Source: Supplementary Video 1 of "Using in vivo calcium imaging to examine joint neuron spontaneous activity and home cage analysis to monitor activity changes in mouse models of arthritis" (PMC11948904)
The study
The authors image sensory neurons in the L4 dorsal root ganglion of living, anaesthetised mice, picking out those that innervate the knee joint, and monitor home cage behaviour, in models of rheumatoid arthritis and osteoarthritis.

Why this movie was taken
It is an example recording from the antigen induced arthritis model (immunised mice given mBSA into the knee; imaging 2 days later). Sensory neurons express the calcium sensor GCaMP6s from a virus (green, brighter when calcium rises). Fast blue (blue), injected earlier into the knee, is carried back to the cell bodies of joint neurons. Top panel: GCaMP6s time lapse. Bottom panel: the same area from a maximum projection of a z-stack taken at the end of the experiment, a still reference showing green and blue. Arrows mark one fast blue labelled joint neuron in both panels. Confocal, 10x objective, acquired at 3.65 Hz; the printed clock runs 00:00 to 02:42, apparently min:s. Scale bar 50 µm.

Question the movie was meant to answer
What does the calcium signal of the marked joint neuron do over time, compared with its neighbours, when no stimulus is described?

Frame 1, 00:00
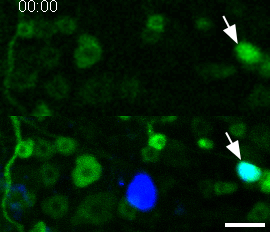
These are sensory neurons of the L4 dorsal root ganglion, whose single axons branch toward peripheral targets and the spinal cord. A spike travelling in from the periphery, or arising in the ganglion itself, can open voltage-gated calcium channels in the cell body, and GCaMP6s turns that calcium entry into a brightening that outlasts the spikes by a second or more. With no stimulus described, the recording asks whether a knee neuron fires on its own two days after mBSA provoked arthritis; in other work, inflammatory mediators sensitise joint nociceptors and can cause such ongoing discharge.

The marked neuron carries fast blue, so its axon reached the knee, and its soma, roughly 30 µm long, suggests a small to medium cell, possibly a nociceptor. A larger fast blue neuron shows almost no GCaMP6s, so its activity cannot be read. Most neighbours are dim, several with sensor in the cytoplasm around a dark nucleus, as expected at rest. The marked neuron is already the brightest and has no clear nuclear gap. It may hold raised calcium, but heavy sensor expression, with some entering the nucleus, or the focal plane could look the same. Only a change from this level will tell activity from expression.

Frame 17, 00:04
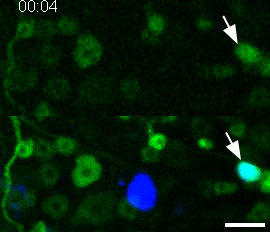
The marked knee neuron is probably clearing calcium left over from activity that began before the recording. Its GCaMP6s signal falls steadily over these four seconds, while most neighbours stay near their starting levels, so at least part of its initial brightness was raised calcium and not just heavy sensor expression. Bleaching should have dimmed the other cells too. Slight tissue movement or a focus shift is a rival explanation, since some neighbours' nuclear outlines change a little, but it would have to affect this cell selectively.

A decline lasting seconds fits a soma in which calcium entry has slowed or stopped, while membrane pumps, the endoplasmic reticulum and mitochondria remove the load; the slow unbinding of GCaMP6s stretches the tail. The neuron still shows no clear nuclear gap, so sensor in the nucleus or out-of-focus light remains possible. The onset was missed, so a spontaneous burst is only inferred; a fresh rise would support it.

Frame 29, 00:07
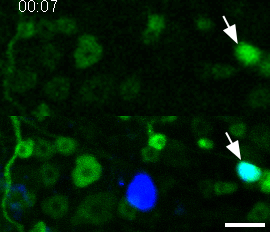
The marked knee neuron is taking up calcium again: the fresh rise that would support ongoing activity has now appeared. Its GCaMP6s signal reaches a low at about 00:05, then climbs over roughly two seconds to well above its level at 00:04, with a slight dip on the way that may be only flicker. Neighbours, including the cell almost touching it, stay flat or dim slightly, so neither a field-wide focus shift nor a ganglion-wide change explains the rise, though a small local focus change could add to it.

The likely cause is a new burst or train of spikes opening voltage-gated calcium channels, with calcium release from internal stores possibly adding to it. A climb over seconds suggests entry outpacing clearance rather than one isolated spike, but GCaMP6s is too slow to count spikes. With no stimulus described, this fits spontaneous discharge; whether it starts in the inflamed joint or in the ganglion cannot be told here.

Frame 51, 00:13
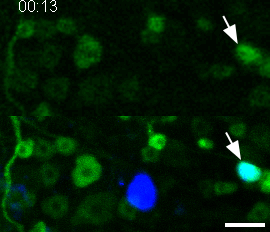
The marked knee neuron is clearing the calcium it gained in the last rise, after holding it high for about five seconds. Its GCaMP6s signal dips for about a second near 00:10, recovers at once, stays roughly a third or more above its quiet level until about 00:12, then falls to about a tenth above it by 00:13. The neighbours, including the adjoining cell, show no matching fall, so bleaching or a field-wide loss of light does not explain it.

The sustained phase, broken by a brief dip, suggests that spiking continued at a low or uneven rate and kept calcium entry close to removal, although slow sensor kinetics could also prolong the signal. The quick final decline, roughly exponential with a time constant of about two seconds, fits entry stopping while pumps and internal stores catch up. Rise and fall together now make a complete transient, strengthening the case for intermittent discharge in this cell.

The soma looks patchier by 00:13, but this does not yet reveal a convincing nucleus.

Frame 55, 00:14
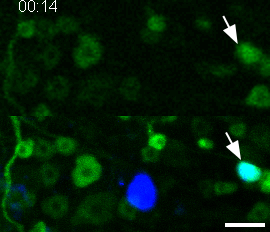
A second neuron, just below the marked one and cut by the edge of the field, has now abruptly taken up calcium. Its GCaMP6s signal is at rest until about 00:13, begins to lift, and then reaches about three times its resting level at 00:14, most of the gain coming within about half a second. This probably reflects a brief, synchronised burst of spikes opening calcium channels across the soma. The onset is only somewhat sharper than the marked cell's climb at 00:05, which took one to two seconds.

No other cell brightens comparably, and this neuron is faint even in the end-of-experiment projection, which spans several focal planes, so a focus change is an unlikely cause.

The neuron shows no fast blue there, so it may serve another tissue, or a part of the knee the tracer missed. Spontaneous-looking activity is therefore not restricted to the identified joint neuron. The marked cell keeps fading slightly toward its quiet level, with no matching rise, giving no sign that the two fire together.

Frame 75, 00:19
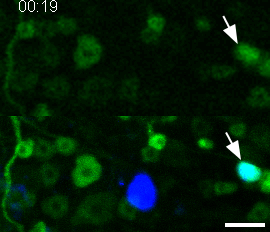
The second neuron has finished taking up calcium and is now clearing it. Its GCaMP6s signal goes on rising after 00:14, reaching between four and five times its resting level at about 00:15, so the whole ascent takes about one and a half to two seconds. It then falls smoothly, losing half its gain in about one and a half seconds, and is dim though not quite at rest by 00:19. One steep rise with a single decay is the shape expected from one short burst: calcium entry stops, pumps and internal stores remove the load, and the sensor's slow unbinding stretches the tail. As it dims, the soma again shows a faint, uneven cytoplasmic signal. A focus shift would not produce such a decay while nearby cells change by a tenth or less.

The marked knee neuron shows no new transient and settles within a few percent of a steady low level, with a raised appearance that may be partly heavy sensor expression. Its fall around 00:12 was no slower than this neighbour's decay, so its earlier plateau more likely reflects longer spiking than slower clearance.

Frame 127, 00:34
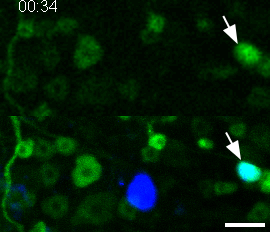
The marked knee neuron is taking up calcium again after a quiet spell, this time gradually. Its GCaMP6s signal is flat from 00:19 to about 00:28, lifts by about a tenth from 00:29 to 00:31, then climbs steadily to roughly half above its quiet level at 00:34. The adjoining cell and other neighbours stay within a few percent, so neither focus nor a field-wide change explains it.

The likely cause is renewed spiking opening calcium channels. A ramp lasting about five seconds suggests firing that starts sparsely and speeds up, with each spike adding calcium before the last load is cleared, although release from internal stores could add to it. Counting the low level that preceded 00:19, the cell showed little or no firing for roughly ten to fifteen seconds, although single spikes could pass undetected.

The second neuron loses its last residual calcium by about 00:25 and does not repeat its transient, so the two cells still show no sign of firing together.

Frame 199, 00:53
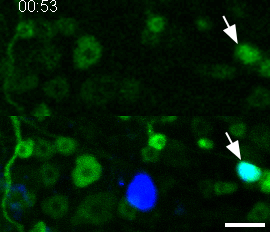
The marked knee neuron completes one bout of calcium entry and goes straight into a larger one. Its GCaMP6s signal keeps climbing after 00:34 to a peak around 00:35–00:36, about 70% above its quiet level, then falls to about 15% above it by 00:40. Before clearance is complete it climbs again from about 00:42 and peaks at 00:44–00:45, 80–90% above the quiet level; some of its brightest points reach the top of the display range, so this peak is a lower limit. The fall is quick at first and then slow, with a small hump near 00:49, reaching nearly the quiet level by 00:53.

Renewed firing probably explains the second rise, and sparse late spikes the slow tail, while pumps and stores remove the load. The peaks lie only about ten seconds apart, so the discharge is irregular rather than rhythmic.

Focus is an unlikely cause: the adjoining, elongated and large neighbours vary by only a few percent through both rises. No other neuron, including the second one, shows a clear transient.

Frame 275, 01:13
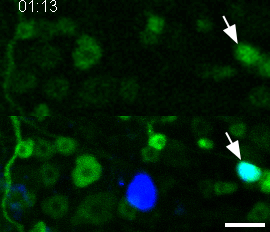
The marked knee neuron fires weakly and briefly in these twenty seconds rather than falling silent. Its clearest event comes at 00:57–00:58, when its GCaMP6s signal steps up about 40% above its quiet level within about half a second and decays over the next two to three seconds. Smaller rises, of about a fifth, appear near 00:55 and 01:09; these are near the limit of detection and could be one or a few spikes, or noise. Between them, from about 01:02 to 01:07, the cell sits within about 5% of the floor reached before 00:34, so calcium entry is then close to balanced by removal.

The step at 00:58 is much sharper than the ramp before 00:35, as expected if a short burst, not a slowly building train, opened the calcium channels.

The neuron remains among the brightest cells even when quiet, and its return to the same floor suggests that heavy sensor expression or a steady resting calcium sets that level. No convincing nucleus appears. The neighbours, including the second neuron, show no clear transient.

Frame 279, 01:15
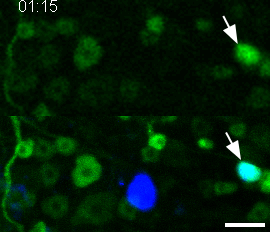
The marked knee neuron takes up calcium strongly again, ending about fifteen seconds that held no event larger than a weak one. Its GCaMP6s signal is at its floor at 01:13, rises slightly by 01:14 and is about 60% above the floor by 01:15, across most of the soma. A gain over one to two seconds resembles its 00:05 climb and is faster than the ramp before 00:35. It fits a short train of spikes letting calcium in faster than pumps and stores remove it: another irregular bout of discharge without a described stimulus.

The second neuron and the large neighbour show no comparable rise, and the adjoining cell changes by only a few percent although its outline shifts a little. The elongated neighbour varies by about a tenth at most. Tissue movement is therefore too small to account for this rise. A decay over seconds would complete the case for a true transient.

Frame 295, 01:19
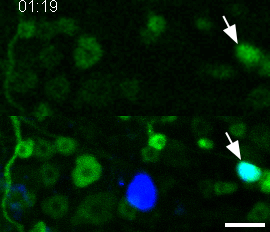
The marked knee neuron holds its calcium for two to three seconds and then clears it, completing a true transient. Its GCaMP6s signal stays about half above its quiet level until about 01:17, dips, recovers briefly at 01:18, and falls to roughly a fifth above it by 01:19. The dip and rebound suggest that a few late spikes interrupted the decay, although noise could contribute. Calcium entry has then probably slowed or stopped, so pumps and internal stores remove the load while the sensor's slow unbinding stretches the tail.

Small tissue movements continue, since the large neighbour's nucleus becomes distinct around 01:17 and blurs again, but that cell's brightness hardly changes and the marked cell does not follow it.

The high phase is somewhat shorter than that of the 00:07 event, suggesting a shorter bout of firing. The second neuron stays dim and no other neighbour shows a clear transient, so the activity again appears confined to the marked cell.

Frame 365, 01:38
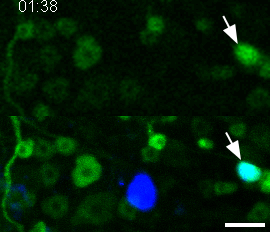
The marked knee neuron has just taken up calcium abruptly after a quiet spell. Its GCaMP6s signal finishes decaying by about 01:22, makes one small hump of about a fifth near 01:24, and then lies flat within a few percent of its floor from about 01:28 to 01:37. It then jumps to about 50% above the floor by 01:38, nearly all of it within about one second and across most of the soma.

Such a step after roughly ten seconds of quiet fits a short burst of spikes opening calcium channels together, like the smaller step at 00:58, rather than the slowly building train suggested by the ramp before 00:35. The unequal pauses again argue against a fixed rhythm. The hump at 01:24 may be one or a few spikes, and single spikes could also have gone unseen.

The adjoining cell stays visible and the neighbours change little as the marked cell brightens, so a focus shift is an unlikely cause. The second neuron shows no jump like its earlier transient. Whether the new rise is brief or becomes a plateau awaits its decay.

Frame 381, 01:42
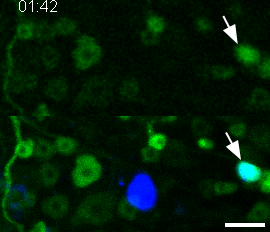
The marked knee neuron is clearing the calcium it gained just before 01:38, which answers the question left open there: this was a brief transient with no long plateau. Its GCaMP6s signal dims slightly by 01:39 and keeps falling to 01:42, across most of the soma. The cell was therefore probably near its peak at 01:38, not at the start of a longer bout. A decline over about four seconds fits spiking that has stopped or become sparse, with pumps and internal stores removing calcium faster than it enters.

The large neighbour's nucleus becomes distinct over the same seconds, and other nuclei sharpen too, so a focus shift may exaggerate the fall. It is unlikely to explain all of it, because the adjoining cell stays visible and no neighbour dims to the same degree. The second neuron shows a clearer ring of cytoplasm but no jump, so the activity again appears confined to the marked cell.

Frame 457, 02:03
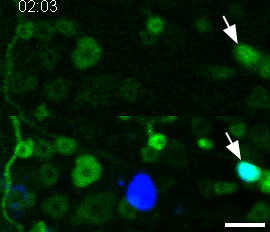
The marked knee neuron stays weakly active rather than quiet, with two modest events in about twenty seconds. Its GCaMP6s signal is near its floor at 01:45, then swells slowly to about a quarter above it, peaking around 01:50, and drifts back by about 01:54. After a few seconds at the floor it rises again at about 02:00, within one to two seconds, to nearly a third above it, and is falling by 02:03.

The slow swell probably reflects sparse spikes whose calcium loads overlap, and the sharper event a short burst; release from internal stores could also contribute to the first. Both are smaller than the 01:38 event, so bout strength varies as well as spacing.

The neighbours vary by only a few percent and none repeats this pattern, so small focus shifts, which blur the large neighbour's nucleus by 02:03, are an unlikely cause. The soma keeps its raised, patchy floor, and a small dark spot at 02:03 is too slight to be a convincing nucleus. The second neuron shows no transient.

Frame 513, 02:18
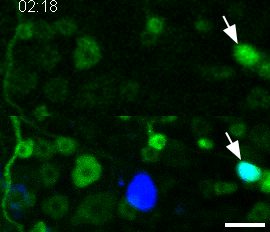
The marked knee neuron fires two closely spaced bouts after a short quiet spell. Its GCaMP6s signal is back at its floor from about 02:06 to 02:12, then steps up about 40% at 02:13 within about half a second. It holds there for about two seconds, sags to roughly 20% at 02:16–02:17, and steps up again by 02:18 to more than 60% above the floor, across most of the soma.

Each step fits a short burst of spikes opening calcium channels, and the level phase after the first suggests that spiking continued for a second or two before pausing. Because the second burst begins before pumps and stores have removed the first load, the calcium adds up. The quiet spell lasted only about seven seconds, shorter than several earlier ones, so the discharge remains irregular rather than pacemaker-like.

The adjoining and elongated neighbours change by less than about a tenth, and others less, so movement cannot account for these steps. The second neuron stays dim, and no other cell shows a matching rise. Whether the new rise becomes a plateau or a brief transient cannot be told yet.

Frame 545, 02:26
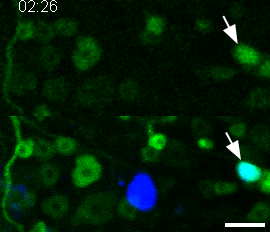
The marked knee neuron holds its calcium high for about five seconds through two overlapping bursts, and then clears it. Its GCaMP6s signal stays about 60% above its floor from 02:18 to 02:20, falls to about 40% around 02:21, climbs again to about 75% at 02:22–02:23, and then declines smoothly to roughly 20% by 02:26. The dip lasts about a second and no neighbour shares it, so it is probably a real pause in entry rather than flicker, followed by renewed spiking.

The final decline, losing half its height in about two seconds, fits spiking that has slowed or stopped while pumps and internal stores remove the load. Together with the 02:13 step, this is a cluster of three bursts within ten seconds, the most sustained activity since the paired rises of 00:35 and 00:45. The cell therefore appears to alternate clusters of bursts with weaker, isolated events.

The large neighbour's nucleus is more distinct at 02:26, but its brightness is almost unchanged, so focus explains little of the fall. The second neuron stays dim, and no other cell shows a matching event.

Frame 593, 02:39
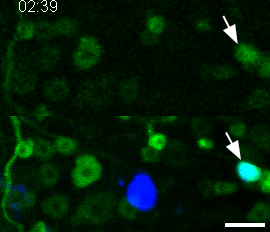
The marked knee neuron finishes clearing the calcium from its last bursts and returns to quiet. Its GCaMP6s signal falls from about 20% above its floor at 02:26 to about 10% by 02:29, reaches the floor by about 02:32, and then stays flat within a few percent until 02:39, with no new rise. A smooth tail of this kind fits pumps and internal stores removing residual calcium after spiking has stopped or become very sparse.

The level it reaches is the same, within a few percent, as in its quiet spells near 00:20, 01:05 and 01:30. The sensor has therefore not bleached noticeably, and the floor behaves like a stable baseline rather than slowly decaying activity. Heavy sensor expression or a steady, raised resting calcium could set it. The marked soma shows a small dark spot, as at 02:03, but still no convincing nucleus.

The second neuron stays dim and no other neighbour shows a transient, so its single early event still has no repeat.

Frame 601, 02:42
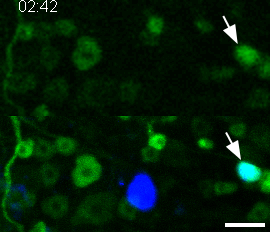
The marked knee neuron may be starting another bout of calcium entry as the recording ends. Its GCaMP6s signal is at its floor until about 02:41 and is about 15% higher at 02:42, as renewed spiking would produce. The evidence is weaker than for the earlier bouts: the gain covers only the last second and is little larger than the signal's flicker, and no decay is recorded to settle it.

Over the whole recording, the marked cell shows repeated transients of varying size, onset and length, separated by quiet spells of up to about twelve seconds, above a stable, bright floor. The second neuron, still dim here, fired one large event, and the other readable neighbours showed none. This fits ongoing discharge in a knee afferent. In other work on this arthritis model, 4 of 24 joint neurons fired spontaneously, all C-fibres, against none in controls [PMC4929491], so inflammation is a plausible driver; but one cell without a control cannot show that arthritis caused it, or whether the spikes began in the joint or the ganglion.

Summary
Sensory neurons of the L4 ganglion carry spikes from the periphery to the spinal cord. Spikes reaching the soma open calcium channels; pumps and internal stores then clear the calcium, and GCaMP6s reports the balance with a lag of a second or more. The marked knee neuron begins bright and falls until about 00:05. It rises by 00:07, stays high to about 00:12 and falls by 00:13. After its longest quiet spell, about twelve seconds, it ramps up from 00:29 to a peak at 00:35, and peaks again, highest of all, at 00:44–00:45. A brief step follows at 00:58, a stronger event at 01:14–01:18, another step at 01:38, a low swell around 01:50, a small event at 02:01, and a cluster of three bursts at 02:13, 02:18 and 02:22. Weaker humps near 00:55, 01:09 and 01:24 and a late rise at 02:42 are uncertain. The cell is more than a tenth above its floor for about half the recording. A second neuron rises between 00:13 and 00:15 to more than four times its resting level and is almost back by 00:19; other readable neighbours show no clear transient. Intermittent spiking probably drives these events.

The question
The movie answers this well for the marked cell. It shows repeated, irregular calcium rises of about 20 to 90% without a described stimulus, while most neighbours stay within a tenth of their resting level. Frames 00:05–00:13, 00:29–00:53, 01:13–01:19 and 02:13–02:26 show this best. Neighbours do not follow and the tissue shifts by no more than one or two micrometres in plane, so movement is an unlikely cause. The 00:14 frame shows that activity is not exclusive to the joint neuron: a neighbour without visible fast blue fires then, while the marked cell is fading. The movie cannot show spike counts, where spikes begin, or whether arthritis causes them. In other work, joint neurons in this model fired spontaneously in 4 of 24 cases, all C-fibres, and in no controls [PMC4929491]; in a different inflammatory model, nerve block with lidocaine stopped about 92% of such transients, placing most of their origin in the periphery [PMC11017743]. Electrophysiology, nerve block and control animals would settle these points here.

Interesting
The marked cell's onsets come in two forms: gradual ramps over several seconds (00:29–00:35) and steps within about a second (00:58, 01:38, 02:13, 02:18). Ramps could mean accelerating, sparse spikes and steps short bursts, or store release could shape the ramps. The forms are clear, their cause is a guess. Intracellular recording during imaging would test it.

The second neuron and the marked cell clear calcium at similar speeds, with time constants of about one to three seconds, so the marked cell's longer events probably reflect longer spiking rather than slower clearance; confidence is moderate. Matched evoked spike trains in both cells would test it.

The adjoining cell does not brighten with the marked neuron; it varies by about a tenth at most. In other work, inflammation increases gap junction coupling between the satellite glia around different ganglion neurons [PMC4602093]. This pair may be uncoupled, or the spread too weak to see. Stimulating one cell while imaging the other, with and without gap junction blockers, would test it.

The marked cell returns to the same bright floor, within about 5%, in every quiet spell, without a convincing nuclear gap. Heavy expression, sensor in the nucleus or raised resting calcium could explain this. Blocking the nerve would show whether ongoing spikes hold the floor up, and lifetime calcium imaging with a nuclear stain would separate the rest.

